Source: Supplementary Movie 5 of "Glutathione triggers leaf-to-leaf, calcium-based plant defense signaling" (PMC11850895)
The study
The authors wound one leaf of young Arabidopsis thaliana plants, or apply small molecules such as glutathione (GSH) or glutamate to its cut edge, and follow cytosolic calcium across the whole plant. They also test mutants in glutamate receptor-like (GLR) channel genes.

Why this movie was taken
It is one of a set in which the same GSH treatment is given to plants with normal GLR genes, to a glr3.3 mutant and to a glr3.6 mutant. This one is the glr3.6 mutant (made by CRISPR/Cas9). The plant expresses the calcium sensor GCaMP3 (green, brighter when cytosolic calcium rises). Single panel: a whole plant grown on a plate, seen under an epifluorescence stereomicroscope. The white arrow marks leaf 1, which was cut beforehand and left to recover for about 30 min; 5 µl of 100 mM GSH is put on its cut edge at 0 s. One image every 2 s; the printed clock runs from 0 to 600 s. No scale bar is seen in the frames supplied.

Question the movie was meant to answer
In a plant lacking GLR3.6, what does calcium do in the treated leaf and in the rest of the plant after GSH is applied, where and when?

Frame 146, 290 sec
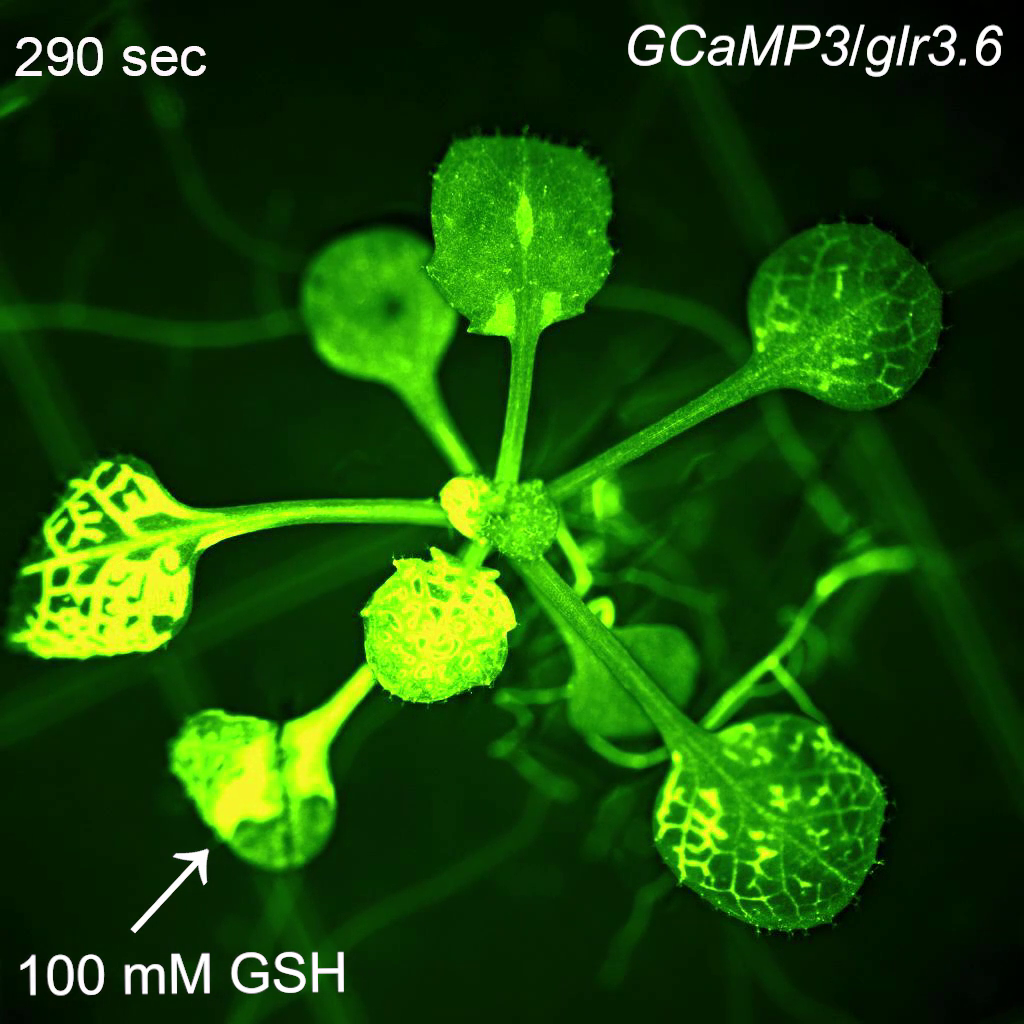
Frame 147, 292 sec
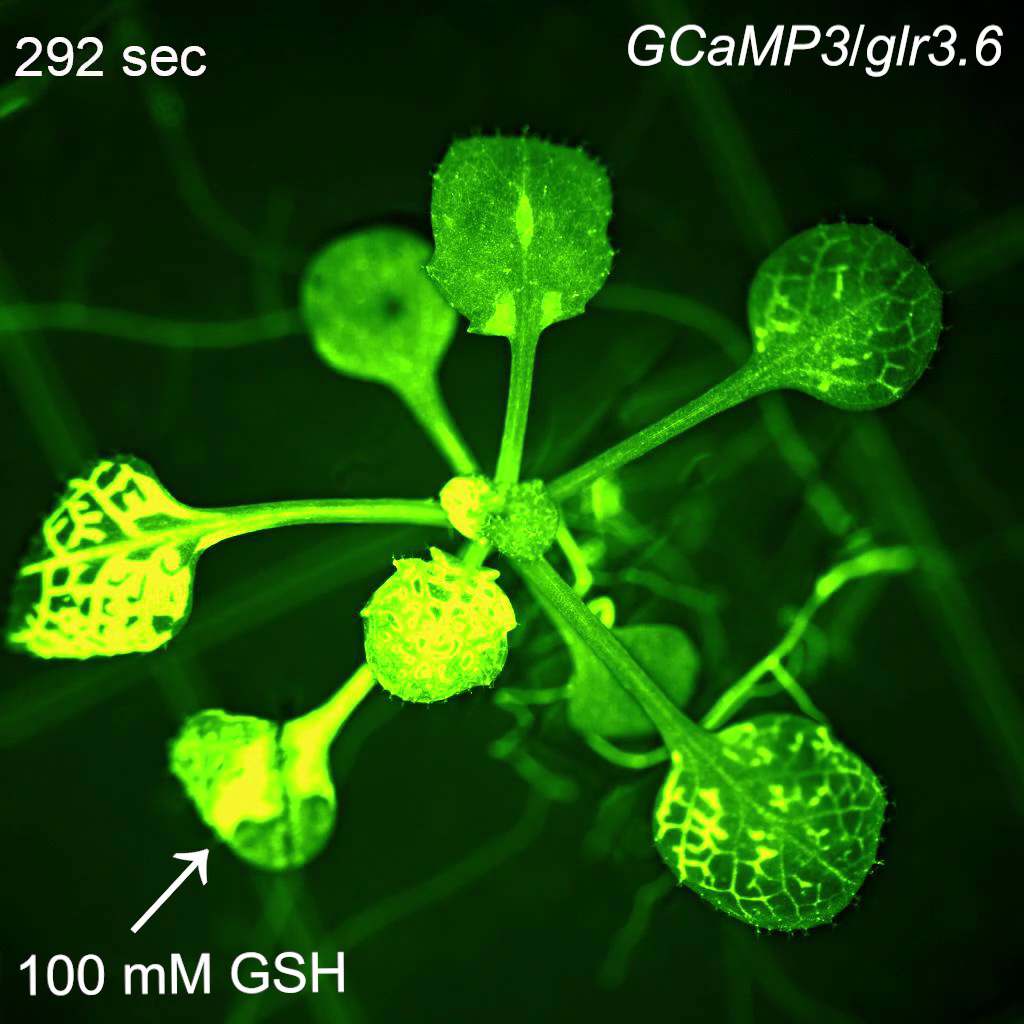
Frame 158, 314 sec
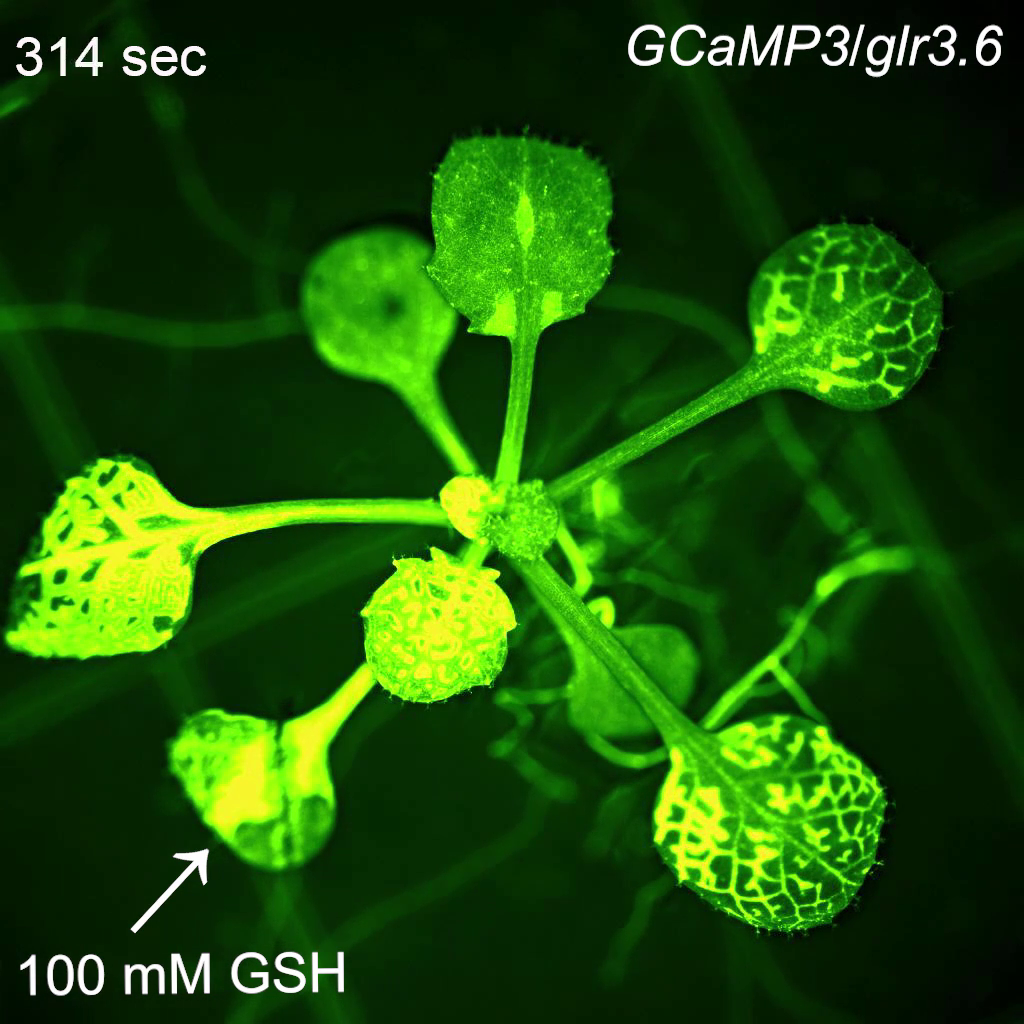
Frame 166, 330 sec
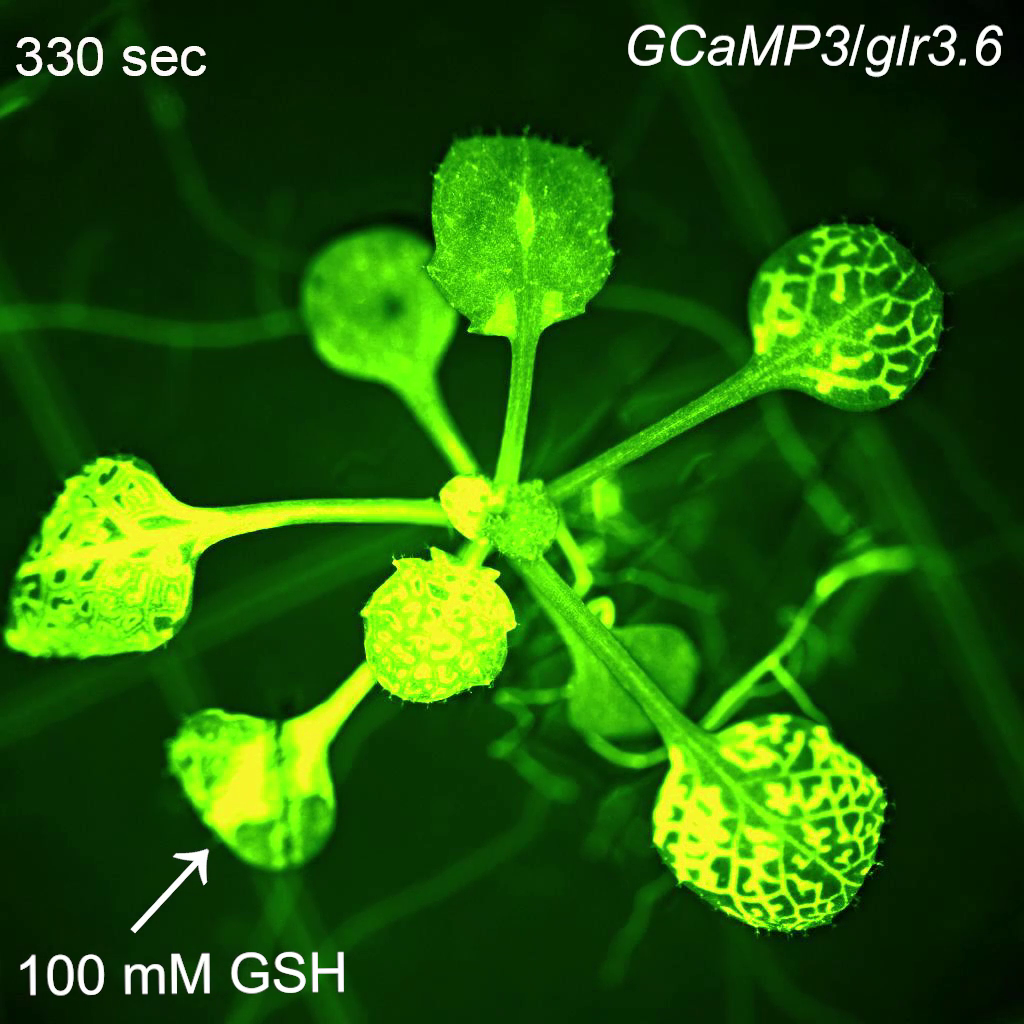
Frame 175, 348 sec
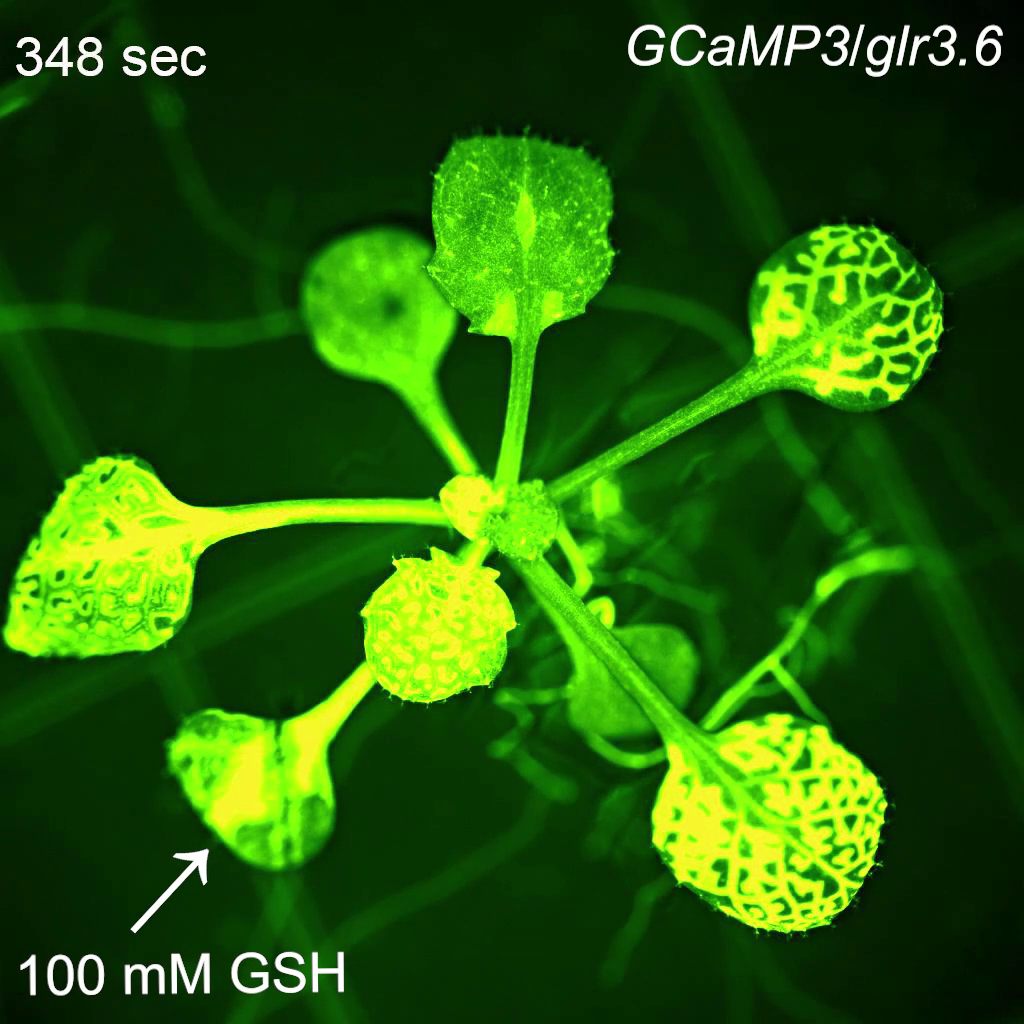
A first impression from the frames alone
Calcium fronts close inward across each areole, leaving a dim ring between bright vein and bright core. Seen: veins light first, bright zones widen into the areoles, then closed loops, dim rings and isolated bright cores appear, and the cores fade. The sequence repeats in several leaves at different times. Inference: mesophyll passes on a transient rise that starts at the surrounding veins and collides at the areole centre, with recovery behind. Alternatively agonist diffuses inward and each cell gives a fixed-length transient. Saturation, the display colour scale and sharpening could exaggerate the rings.

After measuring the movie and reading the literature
Calcium fronts close inward between leaf veins
In unwounded leaves, the calcium rise that arrives through the veins sweeps inward from all sides of each patch between veins while the tissue behind it recovers; this was measured in 23 of 25 patches here, also occurs in wild-type plants after three stimuli, and fits the known idea of a messenger diffusing out of the veins, although this movie alone does not prove diffusion.

After glutathione is put on leaf 1 of this glr3.6 plant, calcium in other leaves rises first along the veins, then moves into the tissue islands between them, the areoles. I tested whether the loops and bright cores that follow are real.

They are. In 23 of 25 areoles in two leaves the vein falls while the core rises within the same 20 s; before the signal arrives the same test gives 0 of 25. The core lags by 60-80 s at 9-11 pixels' depth. Clipping is not the cause: green clips but red keeps rising, and single areoles show the moving band well below the top of the scale. The first reader's geometry needs adjusting. The usual picture is dim vein, bright loop, dark core, then a bright core in a dim surround; a bright vein around a dim ring and bright core shows in at most 2 areoles per leaf at once.

It is not special to this mutant. The same test passes in wild-type leaves in 65 of 79 areoles after glutathione, 37 of 38 after glutamate and 37 of 40 after wounding, one plant each. In one glr3.3 plant the veins brighten but areoles do not fill.

The cause is not shown here. The deciding test failed for this movie: only 17 of 25 areoles slow more than a simulated constant-speed relay, and far-leaf speed is nearly flat. In the wild-type leaves 133 of 151 areoles slow more than the relay, which favours a messenger diffusing out of the veins. Two measurements do not fit simple diffusion: wild-type glutathione brightness does not fall with depth, and wound fronts slow more than any diffusion case I simulated. Transients are only roughly of fixed length.

The source paper discusses which veins light first. Its Supplementary Fig. 12 shows the closed loops without describing them, and its plots average the whole leaf. It also shows that glr3.6 weakens the response to wounding, so my finding that GLR3.6 is dispensable holds for glutathione, in this plant.

The nearest paper opened, PMC9586480, describes slow waves leaving veins as a travelling, slowing peak and attributes them to diffusing amino acids. PMC12411437 shows the wave crossing the tissue between veins and stopping short without CNGC2 or CNGC4. What is left as new is modest: glutathione as trigger, in glr3.6, with inward closure and recovery counted. Differences between stimuli in duration and slowing rest on one plant each.

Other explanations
1. Regenerative constant-speed relay (about 0.2; not excluded in glr3.6). For: nearly flat far-leaf speed, and the exponent is at or below the simulated relay in 8 of 25 glr3.6 areoles. Against: slowing beyond the relay in 133 of 151 wild-type areoles over three stimuli; PMC9586480 found wound waves unchanged by plasmodesmal closure and in rbohd and tpc1.

2. Display clipping, colour scale or sharpening (about 0.03). For: heavy processing, green clipped. Against: present in ordered R+G signal at all thresholds; 0 of 25 in pre-signal frames.

3. Strictly fixed-length transients in every cell (a detail of either mechanism, about 0.25). Half-maximum duration by depth: far 82 to 100 s, older 151 down to 99 s, wild-type GSH 134 to 164, Glu 58 to 88, wound 26 to 32. Not constant and not one trend; 18-20% of measured pixels here had not recovered.

4. CNGC2/4-aided spread beyond veins (compatible with 1 or diffusion; untestable here). PMC12411437: spread shortened in both mutants.

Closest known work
PMC9586480 (Bellandi 2022), passages opened. Same: slow 'distal waves' leave the veins of unwounded leaves as a travelling peak that slows with time after wounding, glutamate or salt; glutamate front r = a t^0.494, D = 116 um^2/s; local wound waves need GLR3.3 and are normal in glr3.6. Differs: no GSH found in the passages read; no closure inside areoles found there.

PMC12411437 (CNGC2/CNGC4), passages opened. Same: the wave leaves the veins and fully traverses the tissue between them. Differs: wounding; extent measured, not recovery or loops.

PMC9730813, abstract only: glr3.3 glr3.6 in insect resistance.

Left as new: GSH as the trigger, in glr3.6, and counts of inward closure with recovery behind it.

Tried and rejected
Exponent alone as a relay/diffusion test: rejected for this movie, since a simulated constant-speed relay returns 1.48-1.60 rather than 1 and only 17 of 25 areoles exceed it. Clipping artefact: rejected. 'Bright vein, dim ring, bright core' as the main geometry: at most 2 of 14 and 2 of 11 areoles at once. A glr3.6-specific effect: rejected, wild type does the same. Two searches on vein-to-mesophyll spread and areole rings found nothing closer.

